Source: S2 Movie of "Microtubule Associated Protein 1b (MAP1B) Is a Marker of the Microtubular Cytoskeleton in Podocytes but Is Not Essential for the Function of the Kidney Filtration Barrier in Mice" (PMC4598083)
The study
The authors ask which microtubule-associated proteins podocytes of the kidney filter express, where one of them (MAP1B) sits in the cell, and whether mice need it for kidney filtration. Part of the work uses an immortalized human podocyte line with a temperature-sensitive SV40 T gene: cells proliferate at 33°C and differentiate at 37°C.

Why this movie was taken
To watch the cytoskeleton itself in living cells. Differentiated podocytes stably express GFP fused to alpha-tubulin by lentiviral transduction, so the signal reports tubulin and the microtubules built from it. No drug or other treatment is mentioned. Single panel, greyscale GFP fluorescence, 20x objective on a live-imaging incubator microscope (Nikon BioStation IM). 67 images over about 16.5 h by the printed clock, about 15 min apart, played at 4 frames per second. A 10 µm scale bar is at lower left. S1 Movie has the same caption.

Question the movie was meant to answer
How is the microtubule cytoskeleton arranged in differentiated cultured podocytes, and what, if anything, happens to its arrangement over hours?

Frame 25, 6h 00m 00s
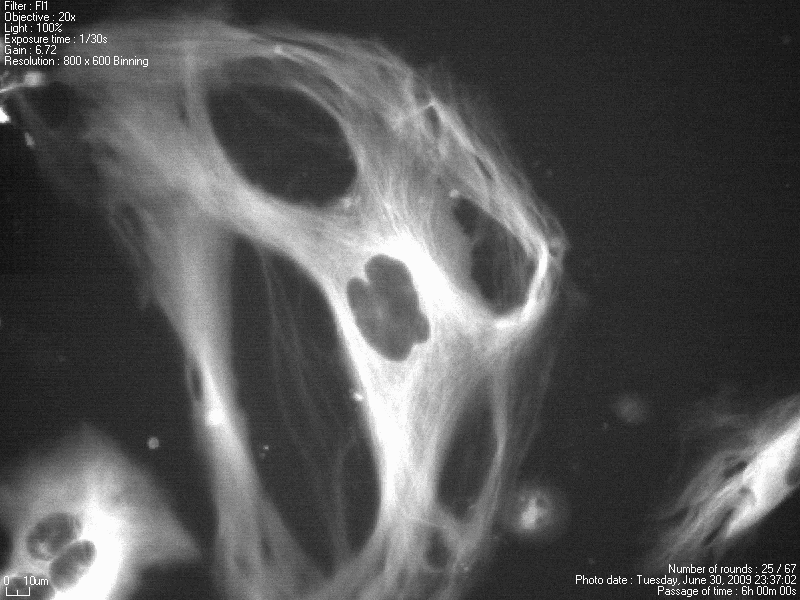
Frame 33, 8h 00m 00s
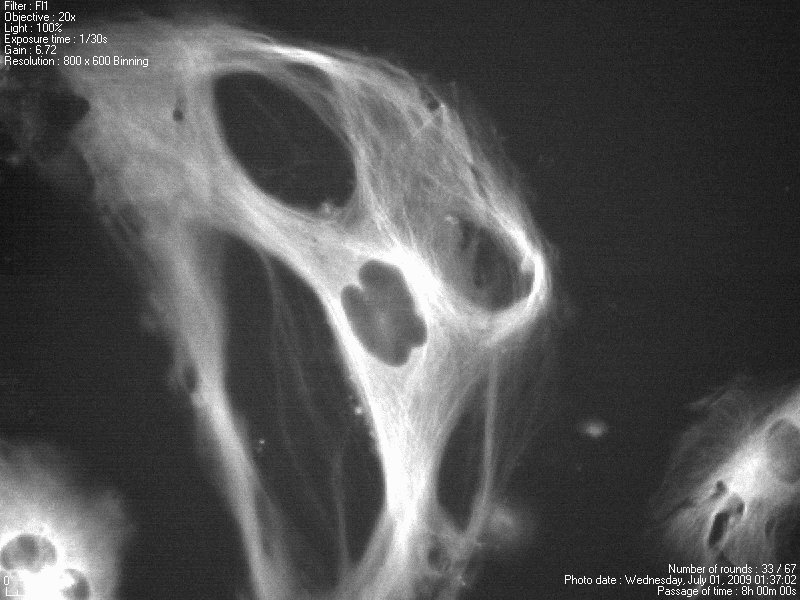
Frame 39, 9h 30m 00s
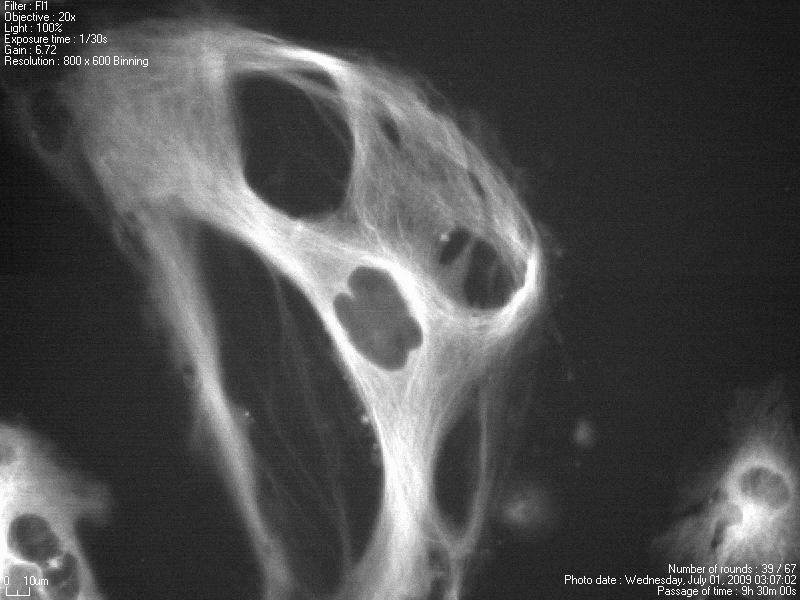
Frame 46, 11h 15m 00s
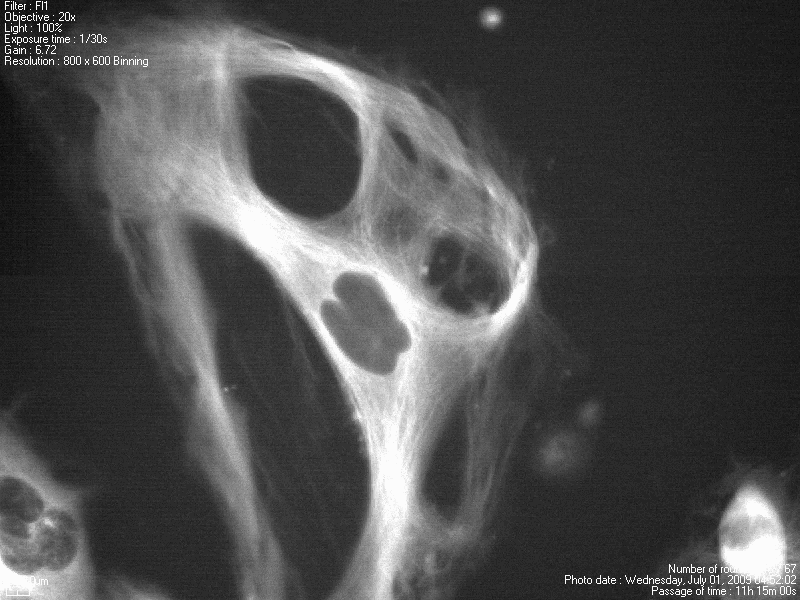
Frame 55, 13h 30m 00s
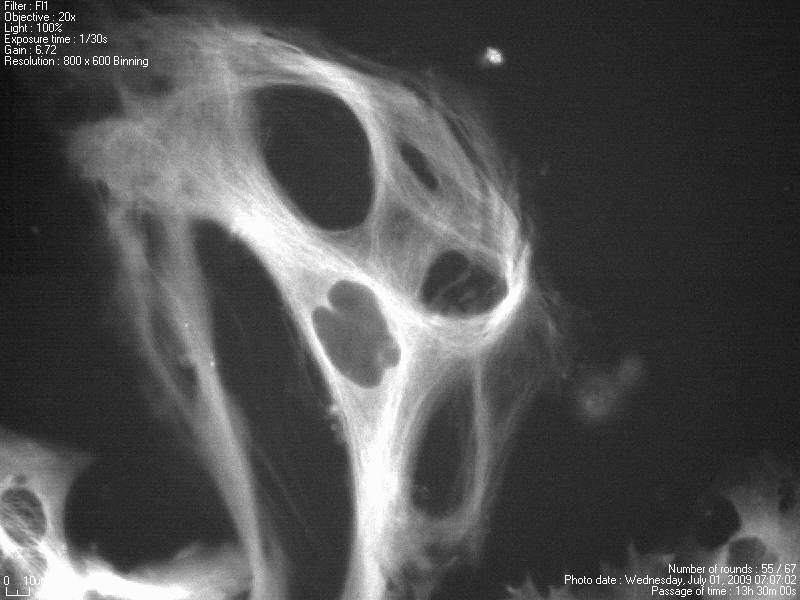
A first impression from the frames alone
One window repeatedly fills with a veil and breaks into struts within a fixed frame of bundles. Frames: a fairly even veil covers much of this window between about frames 23 and 34, clears into compartments with thin struts at frames 38-42, becomes patchy and branched at 44-48, returns to a few struts at 50-57, then partly refills with speckled mesh by 61-67. The bundles around it last throughout. Inference: a thin sheet may repeatedly fail and heal, with struts as remnants of broken film, while bundles act as scaffold. The authors' background does not predict such local cycling in untreated cells. One cell gives too few cycles to claim a period.

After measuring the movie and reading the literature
A gap in podocyte microtubules shrinks and flickers
In one cultured kidney podocyte, one microtubule-poor gap became about two thirds smaller over 16 hours while one side of it brightened and cleared three times, but the tubulin label cannot show whether the cell sheet itself tore and healed.

What cannot be settled comes first: without a membrane or actin label in the same window, these movies cannot show whether a sheet broke or healed. The observation concerns one window in one cell, with three brightenings.

The window is lively, but not quite as first described. Its outline falls from 7703 to 2361 pixels over the movie, with a regrowth from 3480 to about 4750 between frames 36 and 43. Much of the apparent even veil at frames 23-34 is the dense microtubule network beside the nucleus lying over the upper part of an earlier, longer gap; the remaining gap is mostly dark. Mean signal inside falls from 42.5 to 32.7 and rises to 35.3, and the clear fraction shows no repeating rhythm.

A faster event is real. One side compartment reads 26.8, 51.1, 29.0, 47.0, 26.8, 40.7 and 21.6 at frames 39, 40, 42, 43, 46, 47 and 49. The upper window and a cell-free patch stay flat, and focus does not follow. Window signal does correlate 0.59 with the left window, so some shared variation remains.

In fixed cells of this line, windows empty of tubulin have actin across them in both cells of S3 Fig A, and the authors call such regions spared cytosolic areas. That favours an intact, microtubule-poor sheet into which bundles and patches come and go. This is inference from other cells, and the one-frame switches and the regrowth speak against a simple advance of the network.

One actin-labelled cell keeps the other reading alive. Most of its dark areas carry stress fibres, yet an oval hole is open at frame 40, closed at 42, open at 43, closed at 45 and open at 46. Hole cores read about 11-13, like a gap left bare after retraction (12.7), while the same or nearby sites read 31-64 in adjacent frames. That cell retracts at frame 48, so damage is possible. The second tubulin movie has one transient patch, not a cycle.

In the passages read, the paper mentions dynamics and spared areas but neither the flicker nor the holes. Cycles of opening and resealing are known in endothelial cells given a RhoA-inhibiting toxin (PMC10959525; also PMC5490010). Resealing holes in an untreated podocyte would be a new case of that kind. For this window I give it about one in five. Joint tubulin and membrane imaging at faster intervals would decide.

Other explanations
1. Perforation and resealing, struts as remnants (about 25%). For: 1 actin cell shows oval holes at frames 40-41, closed 42; open 43, nearly closed 44, closed 45; open 46-47. Core discs 10.9-13.3, like 12.7 in a gap between strands after retraction (frame 48), against 31-64 at or near the same sites in adjacent frames. S2 has smooth rounded dark compartments at 49-50 and the regrowth of 36-43. Against: no membrane or actin label in S2; dark compartments stay about 22 above cell-free field (free patch about 5), though wide-field haze could do this; some comparison discs in S3 include stress fibres; the actin cell retracts at frame 48, so its late holes may be damage.
2. Overlying material or a dorsal ruffle (about 12%). For: bright particles move in and beside the compartment at 23-50; patches switch within one frame. Against: patches are diffuse and attached to the compartment edge. Not separable without depth.
3. Focus or exposure change (about 3%). For: 0.59 correlation with the left window. Against: upper window and cell-free patch flat while the compartment nearly doubles; focus index flat.

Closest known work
Nearest opened: PMC10959525 (passages): cycles of tunnel opening and closure in LifeAct endothelial cells treated with a RhoA-inhibiting toxin; same kind of event, different cell and inducer. What would be left as new is only the occurrence in untreated podocytes, seen as holes in 1 actin cell and not established in S2.
PMC5490010 (opened, passages): single-cell holes bounded by an actomyosin cable and resealed by lamellipodia-like extensions; not a microtubule frame.
PMC4598083 (opened): same movies; dynamic microtubules and spared areas; no time course.
PMC6042786 (opened, passages): edge membrane oscillations in cultured human podocytes; no internal windows in passages read.
PMC4557973 (opened, passages): podocyte microtubules; no comparable live event in passages read.
PMC4320108 (search listing only, not opened): local lamellipodia in endothelial monolayers.

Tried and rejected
Focus, exposure, saturation and repeated frames: rejected as main cause, with a residual 0.59 correlation with the left window. A period: none in the autocorrelation. Whole-window mean: too blunt, affected by changing outline; replaced by discs. Texture as a hole test: 2.7 against 1.3-1.5 in the upper window; this speaks mildly against an empty hole but steep edges affect it, so not decisive. First automatic hole search in S3 found ground outside the cell; redone with region limits and core discs. Median background was quantised (28 or 36), so the a check and 12 signal values at frames 1-8 are unreliable; mean background used in a check. My first draft called the shrinkage steady; a check shows a regrowth at frames 36-43, now stated.

